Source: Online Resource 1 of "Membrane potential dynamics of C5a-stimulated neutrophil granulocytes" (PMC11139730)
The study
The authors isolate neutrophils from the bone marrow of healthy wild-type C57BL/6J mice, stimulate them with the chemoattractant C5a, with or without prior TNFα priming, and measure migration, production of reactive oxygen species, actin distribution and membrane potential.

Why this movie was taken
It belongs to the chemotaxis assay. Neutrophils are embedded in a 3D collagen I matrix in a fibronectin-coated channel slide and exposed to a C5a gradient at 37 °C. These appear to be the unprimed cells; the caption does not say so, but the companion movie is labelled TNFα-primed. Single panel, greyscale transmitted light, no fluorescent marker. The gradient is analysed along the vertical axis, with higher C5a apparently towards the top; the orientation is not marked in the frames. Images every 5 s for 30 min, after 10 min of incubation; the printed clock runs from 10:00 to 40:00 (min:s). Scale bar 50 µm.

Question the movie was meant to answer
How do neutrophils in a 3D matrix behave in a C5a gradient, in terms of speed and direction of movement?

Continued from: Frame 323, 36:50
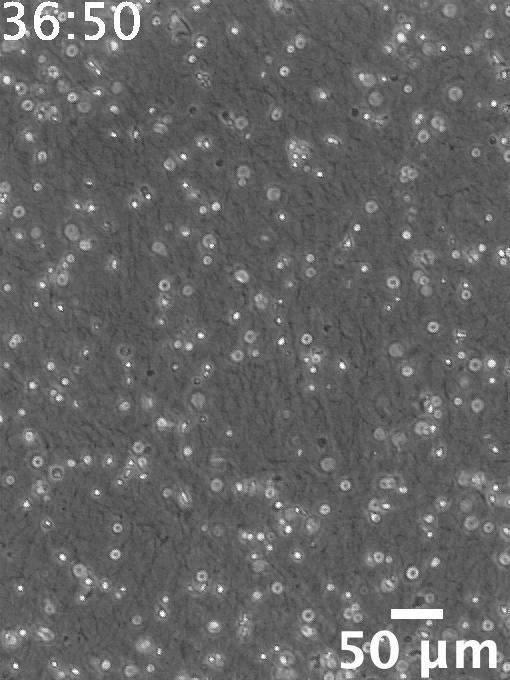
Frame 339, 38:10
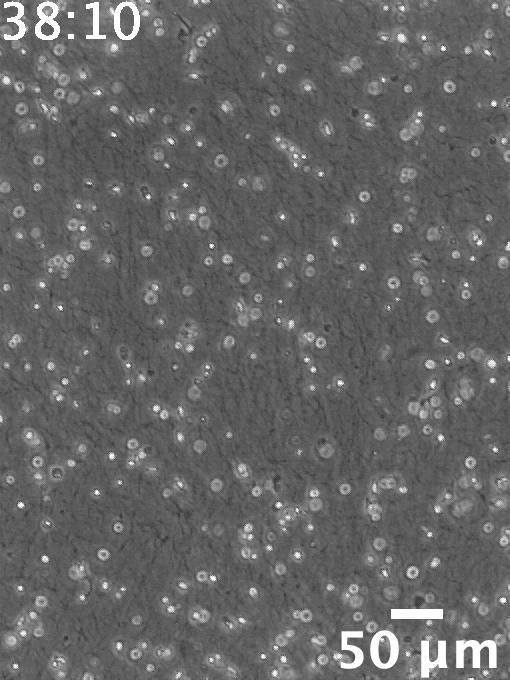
Course changes again show individual neutrophils combining a clear C5a bias with local obstacles or their own polarity: 70 of 86 displaced cells gain ground, but often by bent routes. At the upper right of the crowded group, one cell slides about 11 µm sideways for nearly a minute, overlaps a climbing neighbour, then turns toward the presumed source and gains about 12 µm in 25 s. C5aR1 signalling could have re-aimed its front, though rounding a collagen fibre, or an identity swap during the overlap, could look the same.

Other climbers are steadier. To the right, a blurred body resolves as one cell leaves about 21 µm up the gradient while a small bright partner stays put, so drift is not responsible.

Higher up, two cells about 60 µm apart at the same gradient level, probably sensing similar C5a, behave differently: one moves about 22 µm mainly sideways (17 µm/min), the other retreats about 17 µm. The row I described last time also breaks up, suggesting only a chance alignment. No accumulation at the source is evident.

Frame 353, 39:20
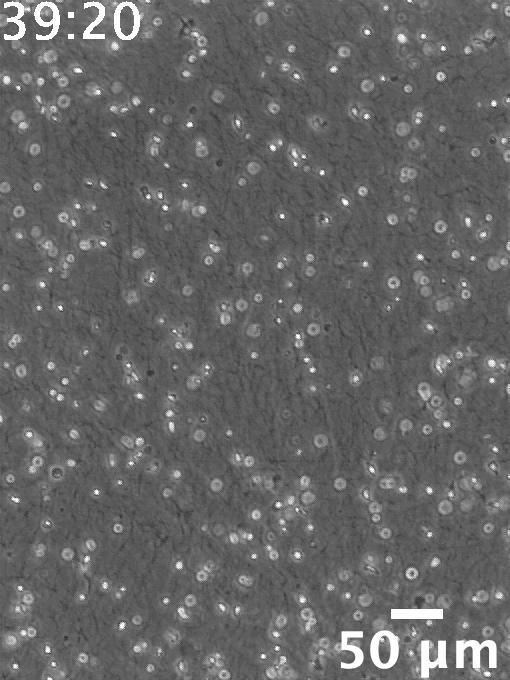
Neutrophils are still crawling up the presumed C5a gradient after nearly 40 minutes, at about the speeds I followed earlier, so the cells show no obvious fatigue. C5aR1 desensitises under strong stimulation in other work, but enough signalling, or self-sustained polarity, probably remains here.

Left of the crowded group, two cells that began close together climb about 18 µm each in 70 s (16 µm/min) on diverging diagonals. Beside the fixed doublet, an elongated cell gains about 17 µm. Just below, another leaves a blurred body by a similar distance while a small companion stays put, so drift is again excluded. A round cell beneath climbs about 10 µm, then veers sideways, perhaps around a fibre or these cells. Near the bottom, one cell slips about 10 µm sideways and slightly away.

The continued lack of build-up need not argue against chemotaxis: the source may lie outside the field, with climbers replaced from below.

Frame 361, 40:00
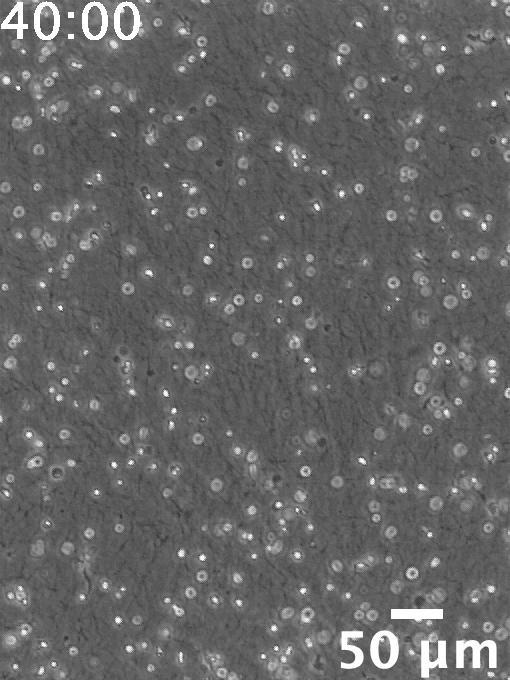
Neutrophils end the recording still crawling, most that I can follow gaining ground toward the presumed C5a source. Beside the fixed doublet, two climbers diverge: one goes diagonally about 12 µm in 40 s (17 µm/min), while the other gains about 14 µm and closes on the doublet, which stays put. Below, a pale cell moves about 12 µm diagonally up the gradient, while a neighbour stretches across it, perhaps squeezing between fibres.

Exceptions remain: in the centre of the field, a pale cell slips about 15 µm, mainly sideways and slightly away. Above the crowded group, another moves about 9 µm, almost purely sideways.

Over 30 minutes the picture fits a biased walk: C5aR1 signalling probably tilts front placement, while self-sustained polarity and pores set each route. The speeds I quote describe selected active cells, not the population mean, since many never moved. Without a no-gradient control, chemotaxis remains likely but unproven. No accumulation at the source is evident.

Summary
Mouse neutrophils sense C5a through C5aR1, a Gi-coupled receptor. In other work, its signalling biases actin protrusion at the front and myosin contraction at the rear; none of these molecules is visible here. At 10:00 most cells looked compact, scattered at several depths in the collagen. By 12:30 many were crawling and already shared a direction: 67 of 86 displaced cells had moved toward the presumed C5a source. The bias never lapsed, but it tightened in the half of the field farther from the source, from about 70% of active one-minute steps before 18:50 to about 87% after 22:50, while the nearer half stayed near 80%. A gradient still spreading through the gel could explain this. Active cells typically crawled at 8–19 µm/min, mostly without long pauses, with some stretching and rounding. Sideways and wrong-way exceptions persisted, but clear retreats became rarer in the far half. Clusters gathered and dispersed, notably at 34:15–35:30. Many cells, including a doublet, held their positions throughout, which excludes bulk drift. The whole fits a biased walk: receptor signalling probably tilts polarity while persistence and pores shape each route.

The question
The movie answers this largely. A subset of neutrophils migrates through the 3D matrix: about 30% of tracked one-minute steps exceed 5 µm, and these have a median near 11 µm/min, with few above 18. Many bodies stay put, some perhaps debris. Overall about 80% of active steps gain ground toward the presumed source. The mean course lies about 30° off the analysed axis, so the real gradient may be tilted or the gel may add its own bias; the TNFα-primed companion movie shows a similar tilt. In that companion a smaller share of steps is active (about 16%) and fewer of these point up (68%), though one movie each cannot establish a priming effect. No build-up is evident between 10:00 and 40:00, although turnover through the field could hide one. Tracks are two-dimensional, the gradient's orientation is unmarked, and there is no no-gradient control. Directed migration is clear; that C5a directs it is likely but unproven.

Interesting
1. Motile and stationary neutrophils coexist within tens of micrometres. They could differ in maturity, C5aR1 level, viability or confinement; bone marrow yields mixed stages. The split is certain, the cause unknown. Test: track cells, then stain for Ly6G, CXCR2, C5aR1 and viability, in gels of different pore size.

2. Wrong-way cells crawl almost as fast as climbers (medians near 11 and 12 µm/min in sustained 90-s runs), so speed and steering are partly separable. One cell passed over a stationary neighbour and then retreated about 56 µm in just over four minutes (28:30–32:50). On average, though, a cell's deviation from the shared course fades within two to three minutes. Confidence is moderate. Test: automated 3D tracking in C5a gradients, uniform C5a and no C5a, with fibre imaging, a fluorescent gradient tracer and a PI3K or Rac activity reporter.

3. Clusters disperse within minutes (27:05, 34:15–35:30), and the number of near neighbours per cell does not rise over the movie, so sustained swarming seems absent. Crossing at different depths is the likeliest explanation, but brief LTB4 attraction remains possible; confidence is moderate. Test: compare encounter rates and durations with randomised tracks, with and without LTB4 receptor (BLT1) blockade, and repeat after TNFα priming.

